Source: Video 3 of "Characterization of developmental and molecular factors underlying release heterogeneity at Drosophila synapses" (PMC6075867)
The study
The authors image transmitter release at individual active zones (presynaptic release sites) of the Drosophila larval neuromuscular junction, where a motor neuron contacts a body-wall muscle, and ask what sets the release probability of each site.

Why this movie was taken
It films release and calcium channels in the same living, dissected third-instar preparation, apparently on muscle 4. Green is Cac-GFP, the tagged Cacophony voltage-gated calcium channel subunit, which marks active zones. Red is jRGECO, a membrane-tethered (myristoylated) calcium sensor in the muscle that brightens when calcium enters through glutamate receptors opened by released transmitter. The caption says both evoked and spontaneous events are included; for this sensor the text gives nerve stimulation at 1 Hz in two-minute sessions, in saline with 1.3 mM calcium. Spinning-disk confocal; the methods describe a 3D stack taken first, then continuous imaging of one focal plane. Whether the opening view is that stack is not stated. Single panel, no printed clock or stimulus mark; frame interval not stated for this movie. Many file frames are repeats. Scale bar 5 µm.

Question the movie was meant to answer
Where and when do calcium signals occur in the muscle along the junction, and how, if at all, do they relate to the Cac-GFP spots?

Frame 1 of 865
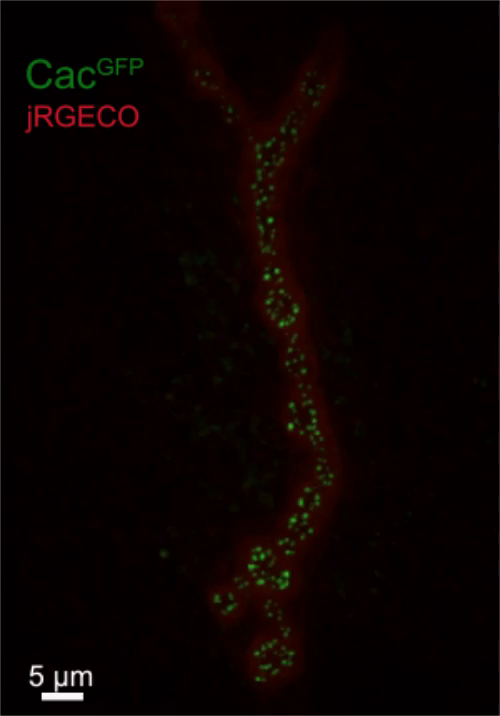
The motor axon has spread over the muscle as a forked chain of boutons, and Cac-GFP marks calcium channels clustered at its many active zones, seen as separate spots that crowd each swelling, some ringing the bouton edge. Spot brightness varies, so the sites probably hold different numbers of channels, though depth relative to the focal plane could add to this.

At this junction, an action potential is known to open Cacophony channels, and the local calcium rise can fuse a vesicle. Glutamate then crosses the cleft and opens muscle receptors that admit calcium, which jRGECO reports beneath the membrane. Vesicles also fuse spontaneously, without a spike. Because each active zone releases only with some probability, the experiment asks which sites answer, how often, and whether channel abundance goes with that response.

The muscle now looks quiet. jRGECO forms a dim, fairly even sleeve around the boutons, with no local flash beside any Cac-GFP spot. This sleeve probably reflects sensor concentrated in the folded postsynaptic membrane (the subsynaptic reticulum) at resting calcium. One frame cannot exclude release between samples, and if this is the opening stack, it gives the map of sites rather than a moment of activity.

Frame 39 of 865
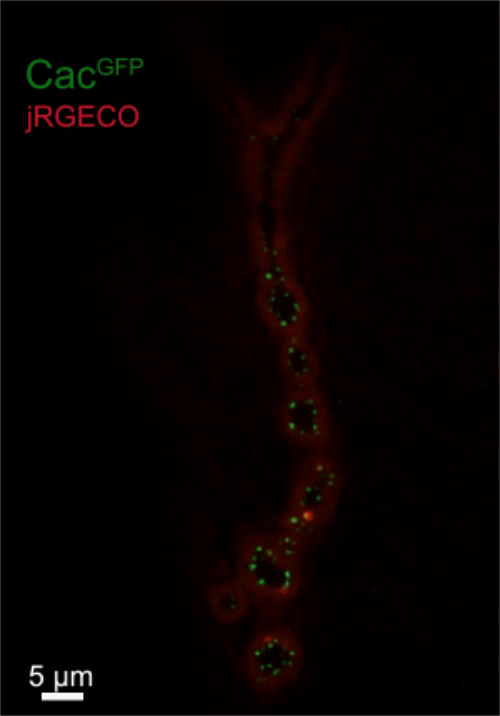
The motor neuron has just driven a broad grouped release, and the muscle is now clearing the calcium. First, jRGECO flared alone at the upper outer edge of the small bouton below the uppermost large one, over about 2 µm, and faded within a few images. After a rest, the muscle then flared together at about fifteen places: at the fork, above and along one flank of the uppermost large bouton, on the small and square mid-chain boutons, through the lower chain, along both edges of the lower large bouton and broadly over the terminal bouton. Only the side bouton stayed silent. One image later, now, little remains: a spot in the lower chain and faint traces at the bouton just above it, the lower large bouton and the terminal bouton.

Because sites up to about 65 µm apart brightened within one image, a nerve spike probably drove this group; the earlier solitary flash could be a spontaneous fusion. Without a stimulus mark, neither is certain. Each signal stays local, as expected if calcium enters through receptors opposite the releasing site.

The opening frame was probably the projected stack: a single plane now cuts through the boutons, leaving dark interiors ringed by active zones, so the missing spots are out of focus, not lost channels.

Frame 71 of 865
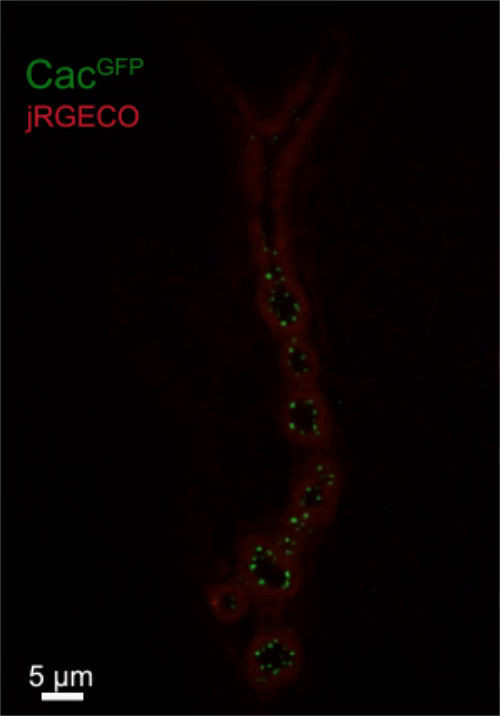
The muscle has cleared the calcium from the earlier grouped release, rested, and then answered a single new release event. All the jRGECO signals of that group were gone by the next sampled moment and the junction stayed quiet. The muscle then flared strongly at the outer edge of the small side bouton alone, and only a faint remnant persists there now. This decay probably combines receptor closure, calcium removal and diffusion, and calcium unbinding from the sensor.

With no partner sites lighting up, a spontaneous vesicle fusion is the likelier cause, though a spike that succeeded at only one in-focus site would look the same. The flash sits across the bouton from its visible Cac-GFP spots, so the releasing site may lie out of focus or hold too few channels to see. Elsewhere, the Cac-GFP spots keep their pattern: sites with plentiful channels can stay silent here, and channel abundance alone does not predict any single event.

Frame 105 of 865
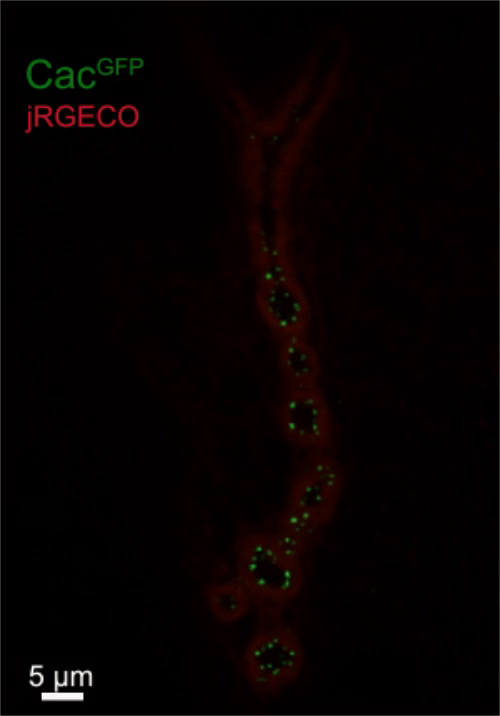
The junction has fired a second grouped response, about as strong overall as the first but at fewer places, and returned to rest. jRGECO flared together in the muscle along one flank of the uppermost large bouton, beside the small bouton below it, along the upper edge of the lower large bouton and around the terminal bouton's outer rim, with weaker spots in the lower chain and along the axon stalk and fork. The side bouton's outer edge, which had just flared alone, brightened weakly at the same place. Such synchrony over tens of micrometres strengthens the case for a nerve spike.

The broad crescents probably combine calcium from several neighbouring releasing sites, or calcium spreading through the postsynaptic folds from fewer. By the next image only about a tenth of the signal lingered, mainly at the two upper boutons, and then the muscle stayed quiet.

The lower chain, lower large bouton and terminal bouton responded in both groups, whereas the square-looking mid-chain bouton, active in the first, stayed silent this time despite bright Cac-GFP spots. Channels are therefore present without guaranteeing release, and the set of sites that answers changes from one group to the next.

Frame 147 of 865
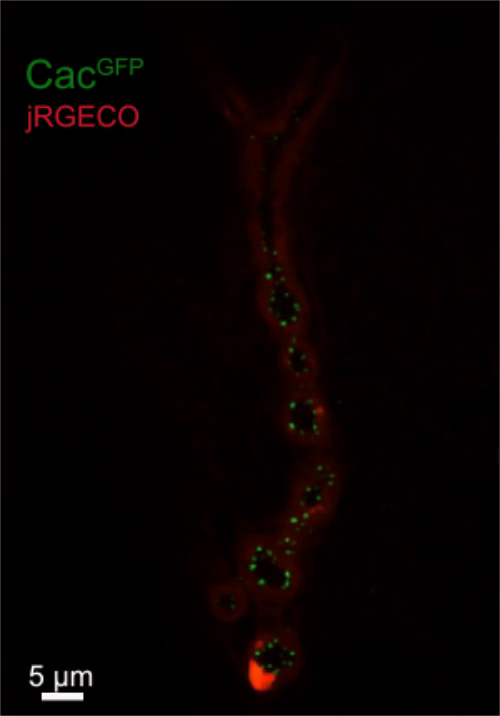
The motor neuron has driven two more grouped releases, and the muscle is now clearing the second. In the third group, jRGECO flared together at the fork, at two places in the lower chain and strongly on both flanks of the terminal bouton, then faded within one image. The terminal bouton next released weakly and alone at one flank, which fits spontaneous fusion. In the fourth group, the muscle flared on one fork branch, beside the stalk, at the square bouton's outer corner, in the lower chain, beside the lower large bouton and, most of all, in a flood about 7 µm long on the terminal bouton. Now about a third of that signal remains, mainly a patch 3–4 µm across on the terminal bouton.

The four groups so far follow each other at nearly even intervals of eight or nine distinct images. That regularity, besides the synchrony, is what a steadily stimulated nerve would produce and chance fusions would not.

The flood is probably too broad for one active zone, so several neighbouring sites, or calcium spreading through the postsynaptic folds, may contribute. It lies partly outside the main Cac-GFP ring, so some releasing sites may be dim or out of focus. The square bouton, silent in the last two groups, answers now, while the uppermost large bouton fails in both: neither failure nor success is fixed, as expected of probabilistic release.

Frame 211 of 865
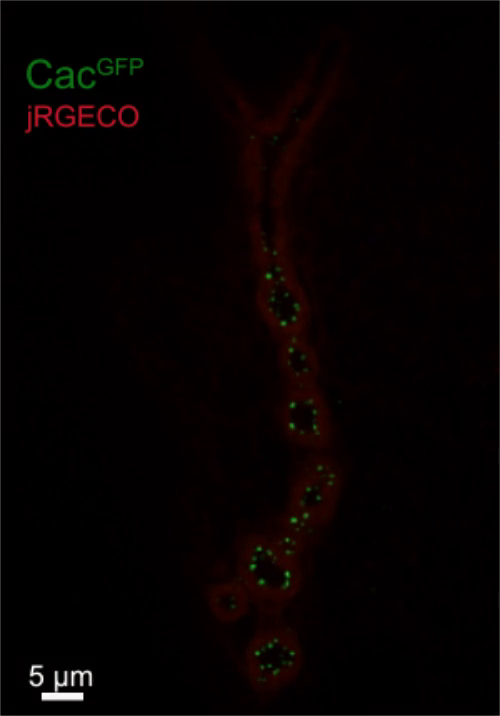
The junction has cleared its fourth group, fired a fifth on schedule, released at a few single sites just afterwards, and fallen silent. In the group, jRGECO flared together at the terminal bouton's far end, over about 2 µm, with a weaker rise at its upper edge, and at the side bouton's outer edge, a corner of the square bouton and the lower chain. The same interval after the previous group, and sites more than 30 µm apart, point to a nerve spike.

In the next image one fork branch flared alone, and in the one after that, a spot beside the axon stalk and a compact spot about 1 µm across in the upper lower-chain bouton. These came one to two images after the group and at other sites, so they could be delayed release that outlasts the spike or spontaneous fusions; the movie cannot separate the two.

The terminal bouton has now released in all five groups, though from different edges, so several of its active zones take part. The side bouton's outer edge, which flared alone earlier, now joins a group. The uppermost and lower large boutons fail although their Cac-GFP rings look unchanged. The stalk responded where few channel clusters are visible in this plane; its Cac-GFP spots in the opening view suggest the site is out of focus.

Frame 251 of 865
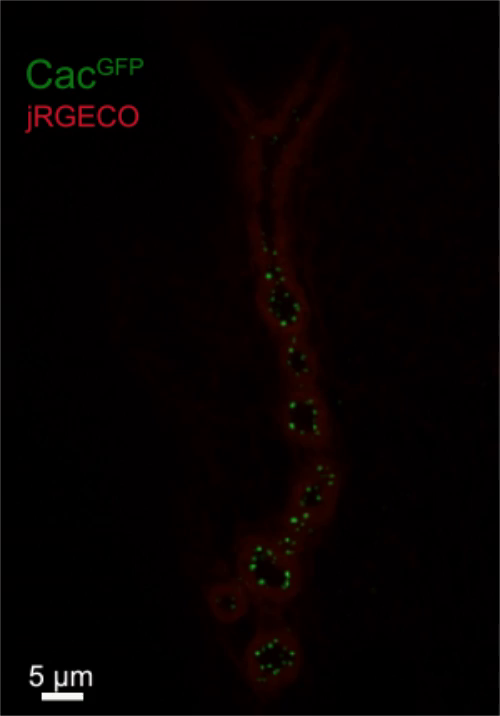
The motor neuron has driven a sixth grouped release, after which the muscle cleared its calcium and stayed at rest. jRGECO brightened together at the fork, along one flank of the stalk, on opposite flanks of the uppermost large bouton, below the small bouton beneath it, faintly at the lower large bouton and around the terminal bouton. This spread along almost the whole arbor, again one regular interval after the last group, points to a nerve spike.

The terminal bouton, active in every group so far, now produces a band about 5 µm long along its far end plus a small separate spot over a Cac-GFP spot. The lower chain, also active in all five earlier groups, now fails, as do the square and side boutons, although all keep their Cac-GFP clusters. Even a region that has answered every time therefore remains probabilistic.

Nearly three quarters of the signal was still present one image later, far more than after earlier groups, and only then did it clear. The spike may have fallen later within the first image, so that the next caught more of the response; slower clearance of a large load is another possibility. No solitary event has been seen since.

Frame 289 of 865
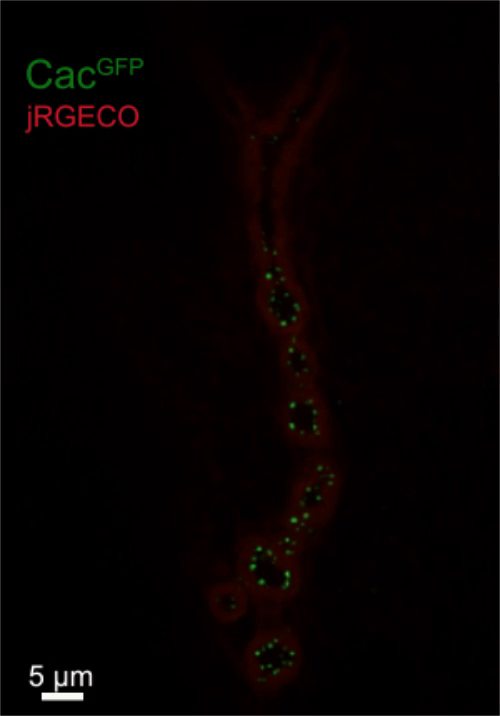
The motor neuron has driven a seventh grouped release, this time as separate, compact events from the fork to the terminal bouton. jRGECO flared together at three places around the fork, on the small bouton below the uppermost large one, at the top of the lower chain, on one flank of the lower large bouton, on the side bouton and at the far side of the terminal bouton. Most flashes are about 2 µm long, so many may reflect single active zones. Almost all were gone by the next image, when a faint spot appeared alone in the upper lower-chain bouton, probably delayed release or a spontaneous fusion. The muscle has since stayed quiet.

The lower large bouton's flash, about 3 µm long, overlaps its brightest Cac-GFP pair, as expected if channel-rich sites release readily, yet the fork answered strongly where few channels are visible in this plane, and the uppermost and square boutons failed. The terminal bouton's flash covers only one end of the band seen in the last group, so that band probably combined more than one site. The side bouton, earlier active at its outer edge, now answers at its inner edge beside its two visible Cac-GFP spots, so at least two of its sites respond to spikes.

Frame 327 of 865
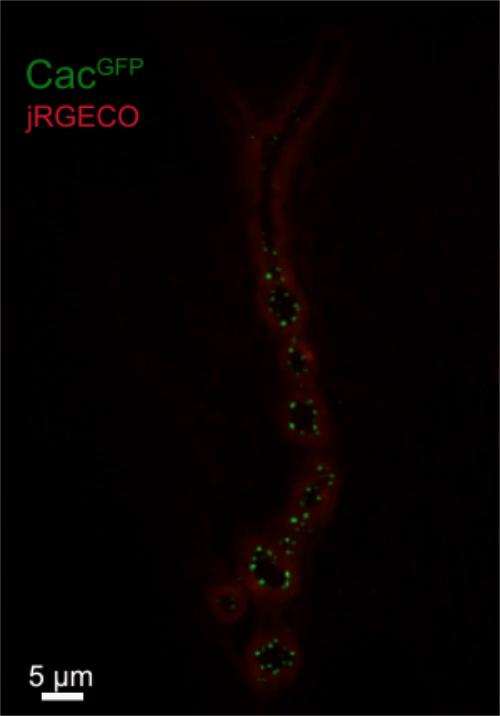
The motor neuron has driven an eighth and a ninth grouped release at the usual interval, and the muscle has almost finished clearing the second. In the eighth, jRGECO flared together on one fork branch, at the upper edge of the uppermost large bouton, in a crescent about 3.5 µm long on the small bouton's outer flank, in the upper lower-chain bouton and on the lower large bouton's outer flank, with a weaker signal over a bright Cac-GFP spot in the lower chain. In the ninth, it flared at the fork, at several spots down the stalk, above the uppermost bouton, on the small bouton's opposite edge, at another flank of the upper lower-chain bouton, on the lower edges of the lower large bouton and at the terminal bouton.

The small bouton thus released from opposite edges in consecutive groups, and the upper lower-chain and lower large boutons also switched edges. Each spike probably draws a different subset of active zones within one bouton. The terminal bouton failed in the eighth group, its first failure, and answered in the ninth. The square and side boutons failed in both.

The faint signal now left on the small bouton is at the place that flared in the ninth group, so it is the tail of that release, not a new fusion.

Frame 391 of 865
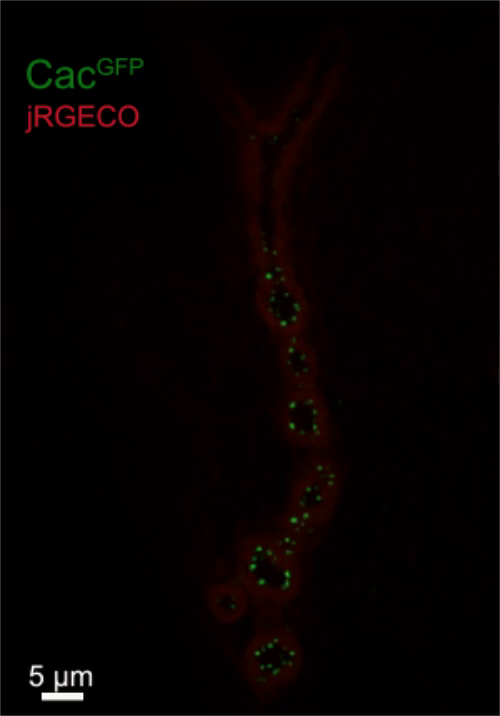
The junction has fired a tenth grouped response, flanked by two solitary events at the lower large bouton, and is now at rest. First, jRGECO flared strongly and alone on this bouton's inner right flank, over about 2 µm. Two images later, at the usual interval since the last group, the muscle flared together at the fork, on the uppermost bouton's lower flank and on the inner edge of the side bouton, with weaker signals at the terminal and small boutons; a nerve spike is the likely cause. After two more images, the lower large bouton flared alone again in a spot about 1.5 µm across, roughly 1.5 µm from its first flash. Each signal was almost or wholly gone within an image or two.

No other bouton brightened with either solitary event, so spontaneous fusions are the likelier cause. The offset suggests two neighbouring active zones. The second flash adjoins dim Cac-GFP spots while the bouton's brightest clusters stay silent. Spontaneous fusion need not follow channel abundance closely, because it does not require a spike to open the channels.

The lower large bouton released twice alone yet failed when the spike came, which shows how loosely the two modes can coincide at one bouton over a short time.

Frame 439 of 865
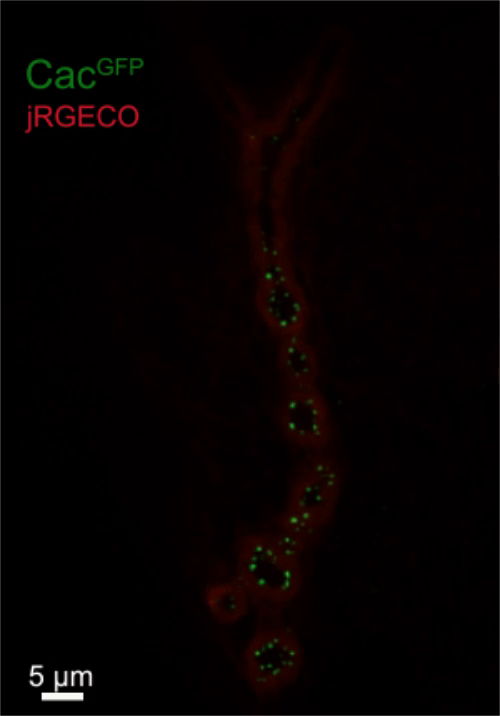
The motor neuron has driven a strong eleventh and a sparse twelfth grouped release, with one solitary event between them. In the eleventh, jRGECO flared together beside the upper axon stalk, above the uppermost large bouton, in a broad crescent over the square bouton's outer edge, in the upper lower-chain bouton and on the terminal bouton's flank. Three images later the square bouton flared alone at its lower edge, over about 2 µm, which fits spontaneous fusion. In the twelfth, only three places answered: one side of the fork, the side bouton's outer edge, strongly and over about 3 µm, and weakly a corner of the square bouton.

So few sites could coincide by chance, but they span nearly 60 µm and appear about nine images after the previous group, as a regular stimulus would predict. One spike can therefore recruit many sites and the next very few.

The square bouton, which had failed or answered only faintly since the fifth group, responds strongly in the eleventh along an edge where Cac-GFP is modest, while its brighter clusters fail. The weak signal still visible at the side bouton's outer edge is the tail of its strong flash. That region has now released alone and in several groups.

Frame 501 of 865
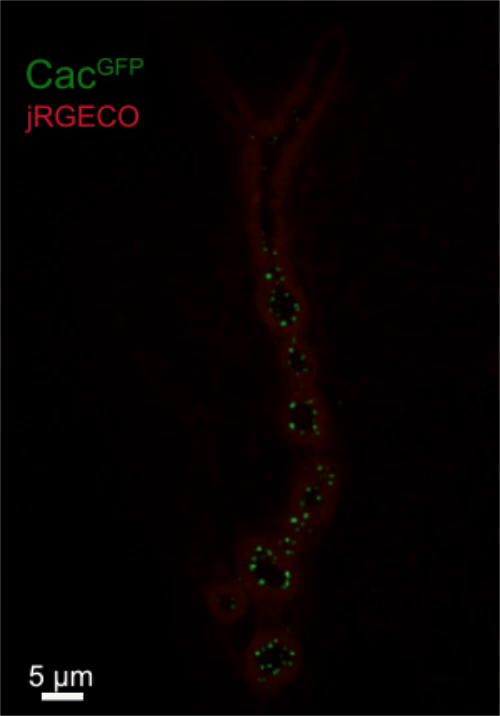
The junction has cleared the side bouton's signal, rested, released strongly at the terminal bouton's far end, and later released at one stalk site alone. jRGECO first rose at the far end by itself, over about 2.5 µm; one image later it covered about 4 µm there, and a small, weaker spot appeared at the lower edge of the small bouton, some 35 µm away. This pair falls at the expected time after the last group, so a nerve spike that succeeded at very few sites is likely. The first rise may be a spontaneous fusion just before it, or the same response caught early.

The terminal bouton's far end also answered in the fourth, fifth and sixth groups, so this region may favour release. Its flash lies mostly outside the visible Cac-GFP ring, beside very dim spots, so the sites responsible may be out of focus; the opening view shows Cac-GFP at this tip.

After another quiet spell, the muscle flared in a spot about 1 µm across on one flank of the axon stalk, then faintly less than a micrometre further along in the next image, with no partner and little Cac-GFP nearby. Spontaneous fusion is likelier here. The junction is now quiet, and the Cac-GFP pattern is unchanged.

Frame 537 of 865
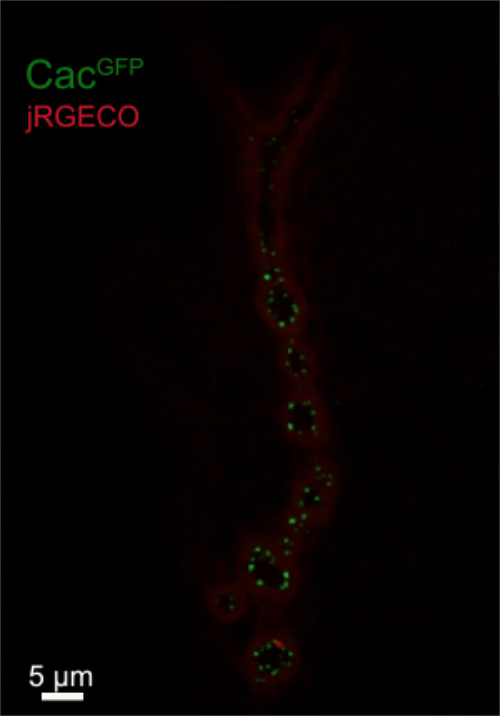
The motor neuron has driven another grouped release at the usual interval, the muscle has cleared it and rested, and the terminal bouton now releases weakly at one small site. In the group, jRGECO flared together at the fork, on one flank of the uppermost large bouton, weakly below the small bouton, at two corners of the square bouton, strongly in the lower chain and in a spot about 1 µm across on the terminal bouton's flank. The side and lower large boutons failed, although the latter's Cac-GFP clusters are the brightest in view. Nearly all the calcium signal was gone one image later.

Now jRGECO rises in a spot less than a micrometre across on the terminal bouton's edge facing the lower large bouton, with only hints of a signal above the uppermost bouton, so spontaneous fusion is likelier than a spike. The spot lies at the Cac-GFP ring and partly overlaps a channel spot, so a single in-focus active zone probably released there. Its small size also supports the view that the bouton's broad floods pooled several sites, or reflected larger calcium spread.

The focal plane has just shifted abruptly, so faint Cac-GFP spots along the stalk are easier to see. This supports the idea that the stalk's responses came from dim or out-of-focus active zones.

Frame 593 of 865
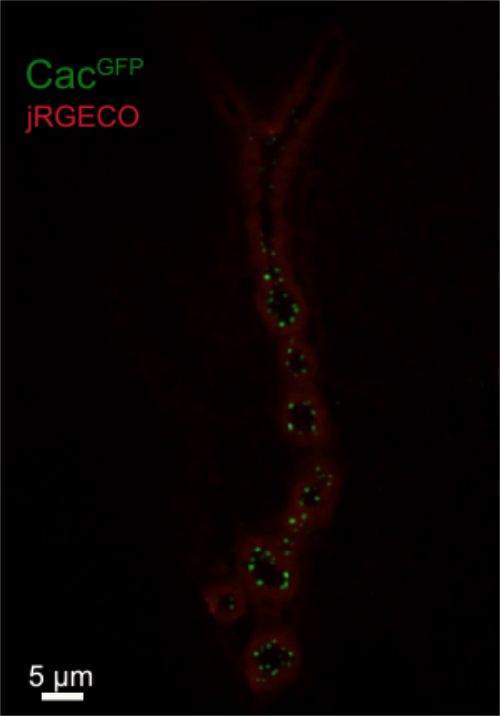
The motor neuron has driven two broad grouped releases, the first the strongest so far, and the muscle has now almost cleared the second. Before them, faint jRGECO spots appeared along the stalk and at several boutons, at different sites in successive images, so they were scattered weak releases rather than one decaying group. The muscle then flared along one fork branch over more than 6 µm, at the uppermost bouton's flank, in a crescent about 4 µm long on the small bouton, at the square bouton's edge, through the lower chain and on the lower large bouton's flank, with only weak spots at the terminal and side boutons. About a third of the signal remained one image later.

A stalk site, then the side bouton's inner edge, next flared singly, probably as spontaneous fusions. In the second group, jRGECO flared at the fork, stalk, small and square boutons, over about 3 µm of the lower chain, at the side bouton's outer edge and strongly at the terminal bouton's far end. The two last, nearly silent in the first group, were among its main responders.

In the first group, the lower large bouton's flash overlaps its brightest Cac-GFP pair, as in the seventh. This repeat favours higher release probability at channel-rich sites, though two successes are few. The weak signals left now at the side bouton's outer edge and the fork are tails of the second group.

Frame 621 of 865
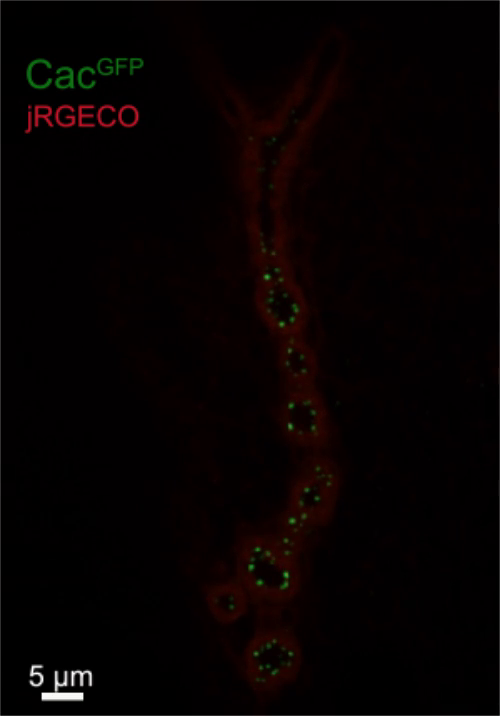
The muscle has cleared the calcium from the last group and returned to rest, and no new release is visible anywhere along the junction. At the side bouton's outer edge, jRGECO fell to a faint trace and then to the level of the surrounding sleeve, while the weaker fork spot faded as well. Neither signal spread to neighbouring boutons as it faded, which fits brief calcium entry at each site followed by local removal and dilution, with the sensor's own unbinding probably setting part of the decay.

The Cac-GFP clusters keep their places and relative brightness through this silence, so even the channel-rich sites of the lower large and square boutons produce no detectable release now. This is expected if channels stay closed between nerve spikes and spontaneous fusion at any one site is rare, typically less than one event per minute in other recordings of this junction (PMC9846329). The quiet lasts only about as long as the usual gap between groups, so it does not show that the nerve or its active zones have stopped responding.

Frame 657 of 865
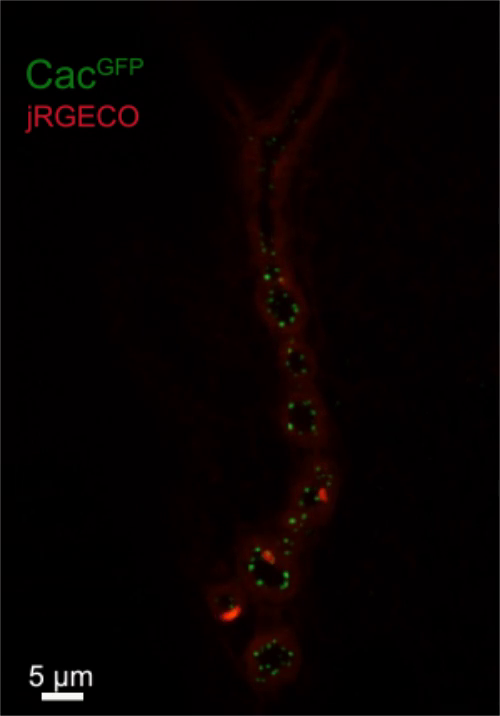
The motor neuron has driven two more grouped releases, and the second recruited every bouton. In the first, jRGECO flared together at the fork, in a streak about 8 µm long beside the stalk, in the lower chain and at the lower large bouton's upper edge, while the uppermost, small, square, side and terminal boutons failed. In the second, one interval later, the muscle flared on one fork branch, along the stalk, at the upper edges of the uppermost and small boutons, at a corner of the square bouton, at several places in the lower chain, and in crescents 3–4 µm long on the lower large, side and terminal boutons. Now only about a sixth of that signal remains, mainly on the side bouton's lower edge, the upper lower-chain bouton and the lower large bouton.

All five boutons that had failed answered the next spike while their Cac-GFP clusters stayed the same, which fits chance at each site rather than lost capacity.

At the lower large bouton, the flash overlaps dim Cac-GFP spots in both groups while the brightest clusters are largely spared. A channel-poor or partly out-of-focus site has probably released, so channel abundance biases the odds at most. This same edge flared alone earlier, so one small region may support both spontaneous and evoked release, though not necessarily through one active zone.

